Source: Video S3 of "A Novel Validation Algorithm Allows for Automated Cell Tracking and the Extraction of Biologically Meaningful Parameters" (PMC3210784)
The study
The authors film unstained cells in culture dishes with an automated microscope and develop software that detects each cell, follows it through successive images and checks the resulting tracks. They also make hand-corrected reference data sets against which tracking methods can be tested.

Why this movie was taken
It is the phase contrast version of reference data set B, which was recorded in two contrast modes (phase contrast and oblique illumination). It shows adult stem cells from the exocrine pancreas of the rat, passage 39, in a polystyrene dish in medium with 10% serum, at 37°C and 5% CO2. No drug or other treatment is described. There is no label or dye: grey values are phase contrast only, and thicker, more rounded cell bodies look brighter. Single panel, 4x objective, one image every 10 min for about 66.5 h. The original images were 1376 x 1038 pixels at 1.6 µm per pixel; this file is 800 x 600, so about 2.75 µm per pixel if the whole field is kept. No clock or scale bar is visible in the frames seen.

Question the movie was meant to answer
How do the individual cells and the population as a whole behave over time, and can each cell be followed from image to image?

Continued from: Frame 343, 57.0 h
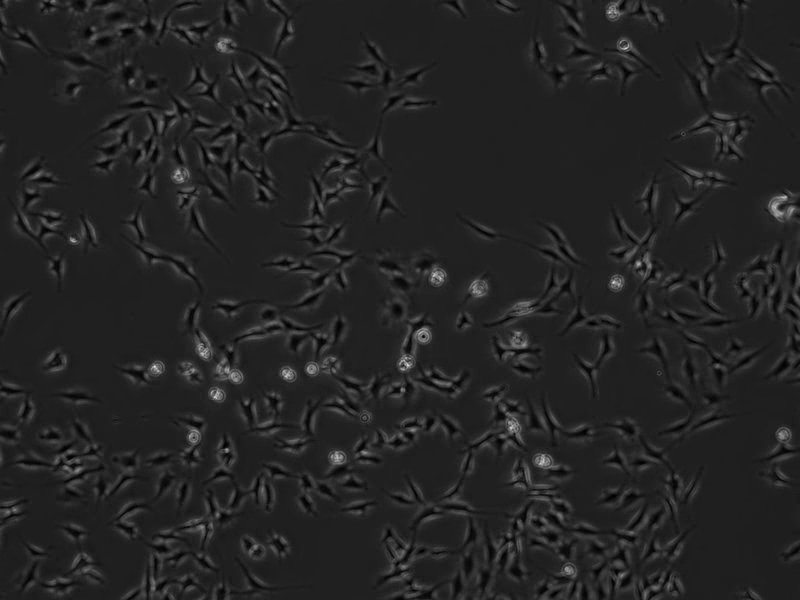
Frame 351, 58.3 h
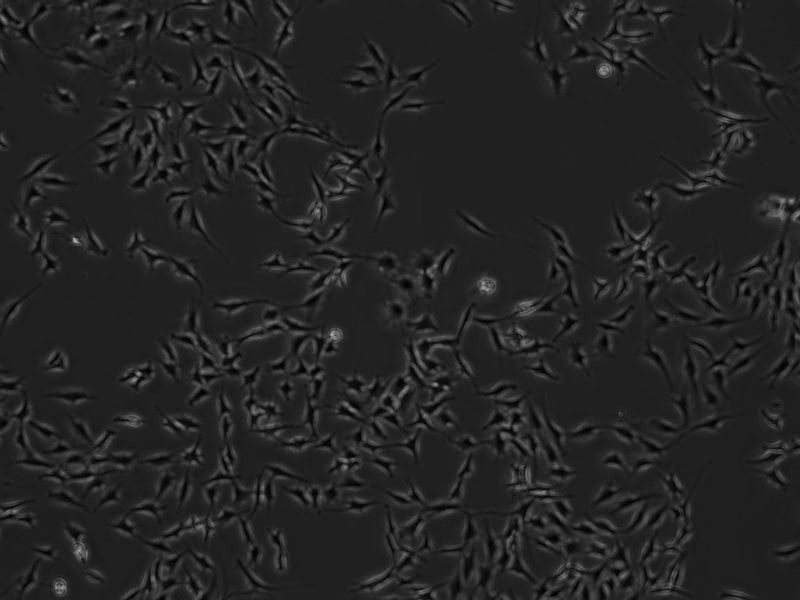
The left-hand wave completes: the clustered cells leave mitosis almost together, and the population rises from about 420 to perhaps 460. Of about eight cells rounded or cleaving at 57.0 h, most are short, paired spindles by 57.5 h, confirming ordinary mitosis. These daughters then extend processes and touch one another, filling much of the open substrate between families, probably as mitotic cortical tension relaxes and integrin adhesions re-form.

Neighbours follow slightly late. At the wave's left edge, a spindle rounds by about 57.5 h as the adjacent sphere yields smaller cells, then itself divides by 58.3 h. Just below, another cell is a sphere from 57.5 to 57.8 h and a cluster of short cells by 58.3 h.

Few spheres remain, so most families are probably back in interphase. Four upper members of the central sheaf have not divided since 46-48 h, and now have compact dark centres and diffuse halos instead of spindle outlines. This suggests a changed shape and perhaps exit from the cycle. An isolated cell right of centre, thickening since about 56.5 h, stays rounded and mottled, suggesting delayed mitosis or death. The small bright cell at left remains inactive.

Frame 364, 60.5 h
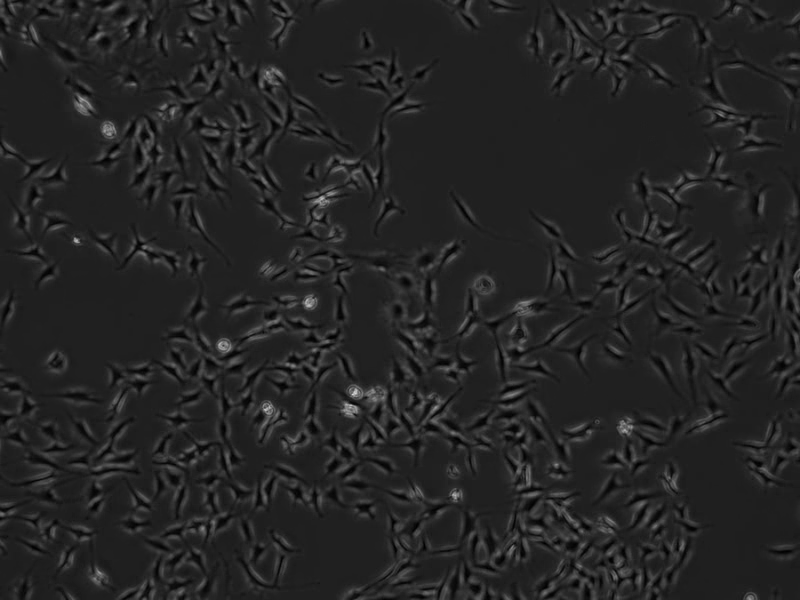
Mitosis surges again, so the lull at 58.3 h was brief, and the population rises from about 460 to perhaps 520. By 58.7 h scattered cells have rounded, and by 59.8 h about ten neighbours are spheres in the lower-right colony, most of them replaced by smaller cells 20-40 minutes later. If they descend from cells dividing there near 49 h, their cycle is about 11 h, again fitting inherited timing.

Below and left of centre, a cell spread at 58.3 h is a sphere at 58.7 h, crossed by a bright band at 59.0 h and two short cells by 59.3 h. Others show the same band, probably a metaphase plate or early furrow. The upper-central family rounds in succession between 59.0 and 59.8 h and enlarges, so its members are still slightly out of phase.

The isolated sphere right of centre never cleaves and dims to a dark-centred ring between 60.0 and 60.5 h. Mitosis is now unlikely; death is possible, although the body does not shrink as the dim upper-right cell did. The small bright cell at left remains inactive.

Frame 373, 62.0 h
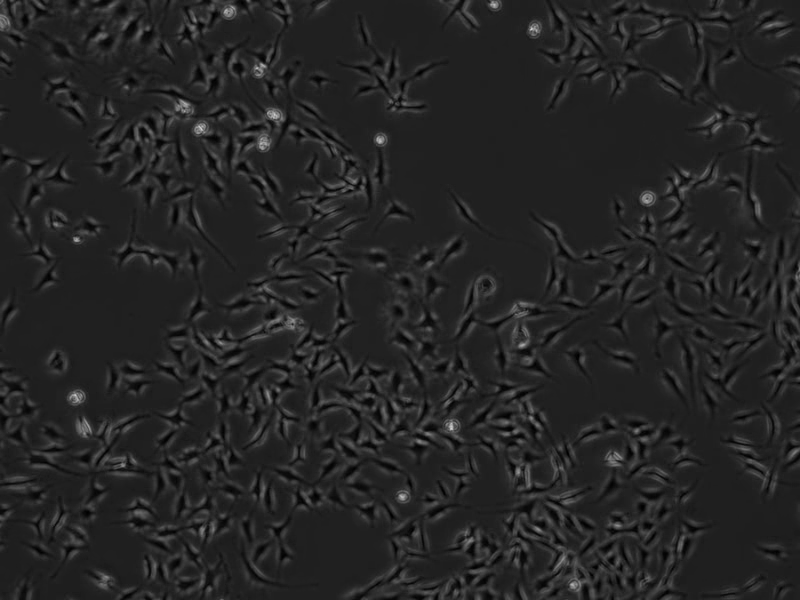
Mitosis shifts from the lower-right colony to the upper-left one, taking the population from about 520 to perhaps 555. About eight lower-right cells are spheres at 61.0 h, roughly an hour after that colony's last peak, and most have been replaced by short cells by 61.7 h. At upper left, about six have rounded by 62.0 h. If they descend from cells that divided there near 51 h, their cycle is again about 11 h.

In the strand below the upper-central family, one cell rounds by 61.3 h and is two bodies at 61.7 h. The next cell is a sphere by 62.0 h, leaving a gap where the strand had been continuous. Mitotic retraction therefore probably breaks contacts here, at least for a time.

Beside the small inactive cell at left, a neighbour rounds by 61.5 h and appears divided by 62.0 h, so local conditions there allow division. Since the small cell shrank long ago and never respread, it is probably dead or dying. The dark-centred ring right of centre keeps its size and never respreads, so whether it is alive remains unclear.

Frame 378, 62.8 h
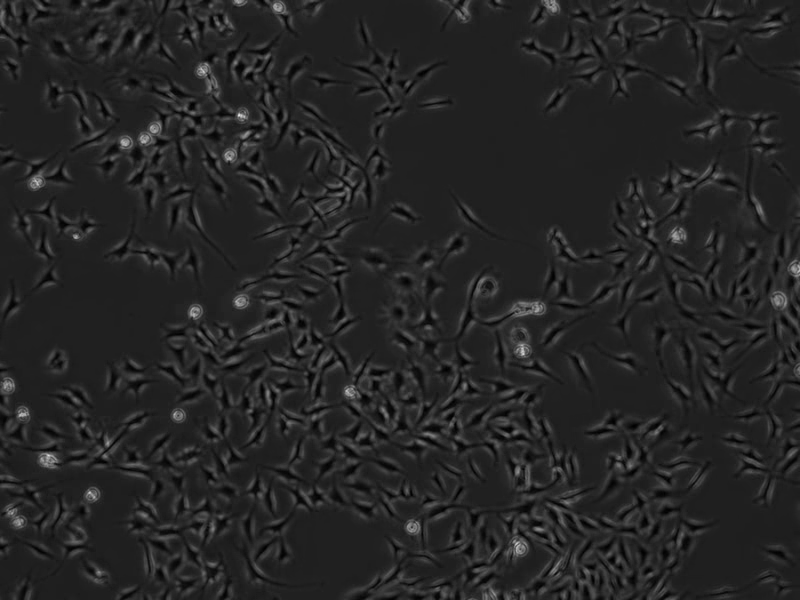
Mitosis keeps moving through the upper-left colony while spreading to lower-left and right-edge families, taking the population from about 555 to perhaps 580. Most of the upper-left cells rounded at 62.0 h are cleaving or replaced by short cells by 62.2 h, and a second set follows. Three neighbours at the colony's left side round almost together, all spheres by 62.8 h, again fitting related cells with similar cycle timing.

Entry into mitosis is fast. Below this colony, a cell still spread at 62.5 h has shortened to a bright oval at 62.7 h and is a sphere at 62.8 h, probably as adhesions release and cortical actomyosin tightens.

In the strand below the upper-central family, the sphere divides by about 62.3 h and its daughters elongate by 62.5 h, largely bridging the gap again, so the broken contact was brief. A family member above rounds by 62.2 h and has apparently divided by 62.7 h. The dark-centred ring and the small inactive cell at left do not change.

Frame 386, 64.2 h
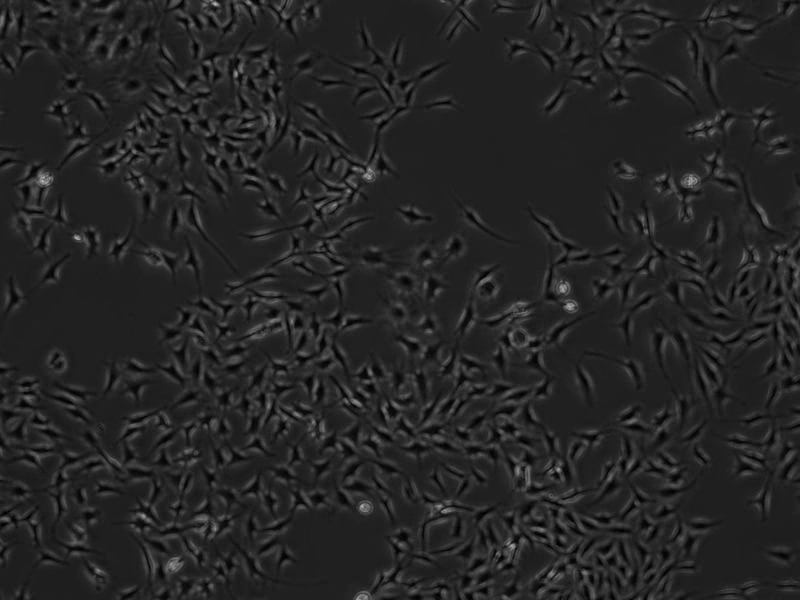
The culture is leaving a peak of mitosis: far more cells finish dividing than round up, so spheres fall from roughly 25 to under 10 while the population rises from about 580 to perhaps 610. The three matched upper-left neighbours are still mostly spheres at 63.0 h, are cleaving together by 63.3 h and have become short spindles by 64.0 h, confirming their near-synchrony. The pair of spheres below this colony also splits together by 63.3 h, and most lower-left spheres give way to smaller cells by 63.5 h.

A cell just below the trio is a sphere at 63.3 h, shows a bright central band at 63.7 h, probably a metaphase plate or early furrow, and is dividing by 64.0 h. The daughters respread into the gaps, packing the colony more tightly.

New rounding is scattered: a cell where the upper-central strand meets the colony rounds by 63.7 h, and two right-of-centre neighbours become spheres together only at 64.2 h. Earlier lulls were brief, so this one need not mean growth arrest. The dark-centred ring and the small left cell remain inactive.

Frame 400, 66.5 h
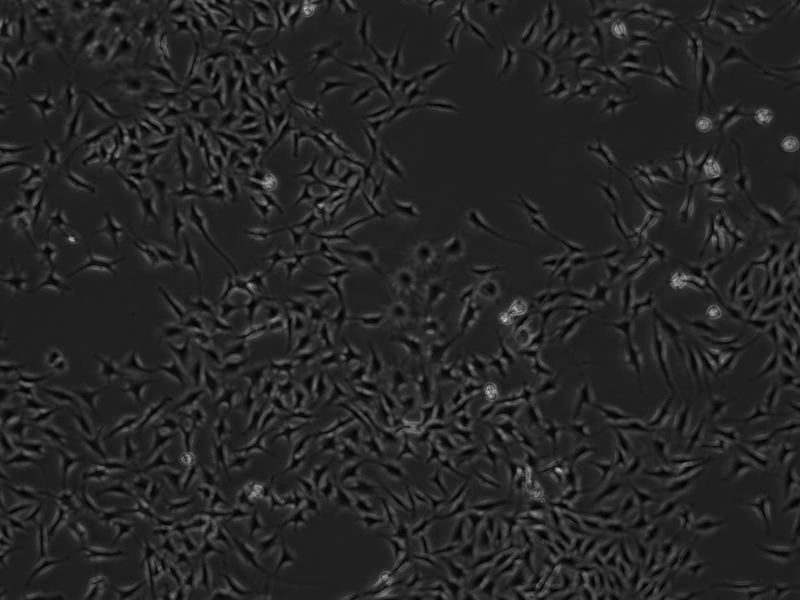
The culture is still proliferating: the lull at 64.2 h ends within 20 minutes, and the population rises from about 610 to roughly 700. New spheres appear in the lower and central families by 64.5-65.3 h, and mitosis then moves to the right. The two matched right-of-centre neighbours have divided by about 65 h. A right-hand family rounds in turn and by 65.7 h is a fan of short spindles, one of which looks bright and rounded again by 66.5 h. Just above, three chain members still spread at 66.2 h are all spheres at 66.5 h, probably related cells entering mitosis together.

Over the whole movie the population grows about 14-fold, mostly after a slow start. Since 28 h it has doubled roughly every 14 h, slower than the 10-11 h inferred for the fastest families, so some cells probably cycle slowly or stop. Four upper members of the former central sheaf still have not divided since 46-48 h. The dark-centred ring and the small left cell remain inactive. Open substrate persists between colonies because division outpaces dispersal, and contact has not visibly halted growth.

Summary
These cells grip the plastic, extend processes by what is probably actin-driven protrusion, crawl modestly, and round up to divide before respreading. About 50 cells settled and lengthened over the first 11 h with few divisions. Scattered division then took the population to about 105 by 28 h. From there it doubled roughly every 14 h, to about 160 at 36 h, 345 at 52 h and 700 at 66.5 h (estimates counted in the matching oblique recording of the same field; cells crossing the edge were not separated from births). Rounding and cleavage often took only 20-40 min, and daughters usually regained processes within an hour or two. Because division outpaced dispersal, families grew into chains, aligned strands and dense colonies, leaving open substrate between them. From about 36 h, mitosis passed through the culture in local bursts, with neighbours often rounding within 40 min of each other. Not every mitosis was normal: the central cell began to cleave at about 5 h but its two halves merged again. At least one cell, at upper right, probably died. Growth had not visibly stopped at the end.

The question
The movie answers the population part clearly: cells multiply about 14-fold, speed up after a slow start, and form colonies, as the 0, 36.3, 52.2, 58.3 and 66.5 h frames show. It answers the individual part partly. Attachment, crawling, rounding and division can be followed in isolated cells, as at 15.5-18.3 h and 52.5-53.3 h. Identity is easy to carry when steps are short compared with spacing, as at 0-0.2 h. By 58-66.5 h, touching cells and near-simultaneous divisions make many assignments ambiguous by eye. No tracks are drawn here. The authors' separate genealogy video of this data set follows one lower-left founder to more than 30 descendants, so such tracking is possible for one founder, but most family relations and cycle lengths given here remain inferences.

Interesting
1. Neighbours often divide together, as the central family did at 45-47 h and three upper-left cells at 62.8-63.3 h. Relatives do share timing: in the tracked genealogy the founder's descendants divide near 13.5 h, 27.5-28.7 h, 35.8-36.5 h and 45.5-47 h, and most then between 54.7 and 59.3 h, so synchrony lasts several generations but loosens. In other mammalian lineages cycle length also correlates up to second cousins (PMC7018508). Inheritance is not the whole story, because cells of other founders joined this clone's bursts at 45.8 and 57 h. I am fairly confident of both points, but not of what aligns the different clones; chance and shared surroundings remain open. Compare verified relatives with unrelated neighbours at equal distance.

2. Four upper cells of the former central sheaf have not divided since 46-48 h and have dark, compact centres and diffuse halos at 58.3 and 66.5 h. In the oblique recording they are large, bright, round bodies, so they look thick rather than flattened. They descend from the central cell whose first cleavage failed, and this family's mitotic spheres look about a tenth wider than most others. They could be polyploid cells leaving the cycle. I am fairly sure of the failed cleavage but unsure of the link: their sisters kept dividing, similar cells appear at upper left, and failed cytokinesis alone did not arrest human fibroblasts (PMC554097). Stain for DNA content, nuclear number, p21 and EdU.

3. Some cells stop beside dividing neighbours. The small left cell first spread, then shrank between about 23 and 33 h to a bright remnant that never recovered, so it is probably dead or dying. The dark-centred ring right of centre lost its brightness at 60-60.5 h without shrinking, so its fate is less certain. Test both kinds with viability dyes and caspase markers.

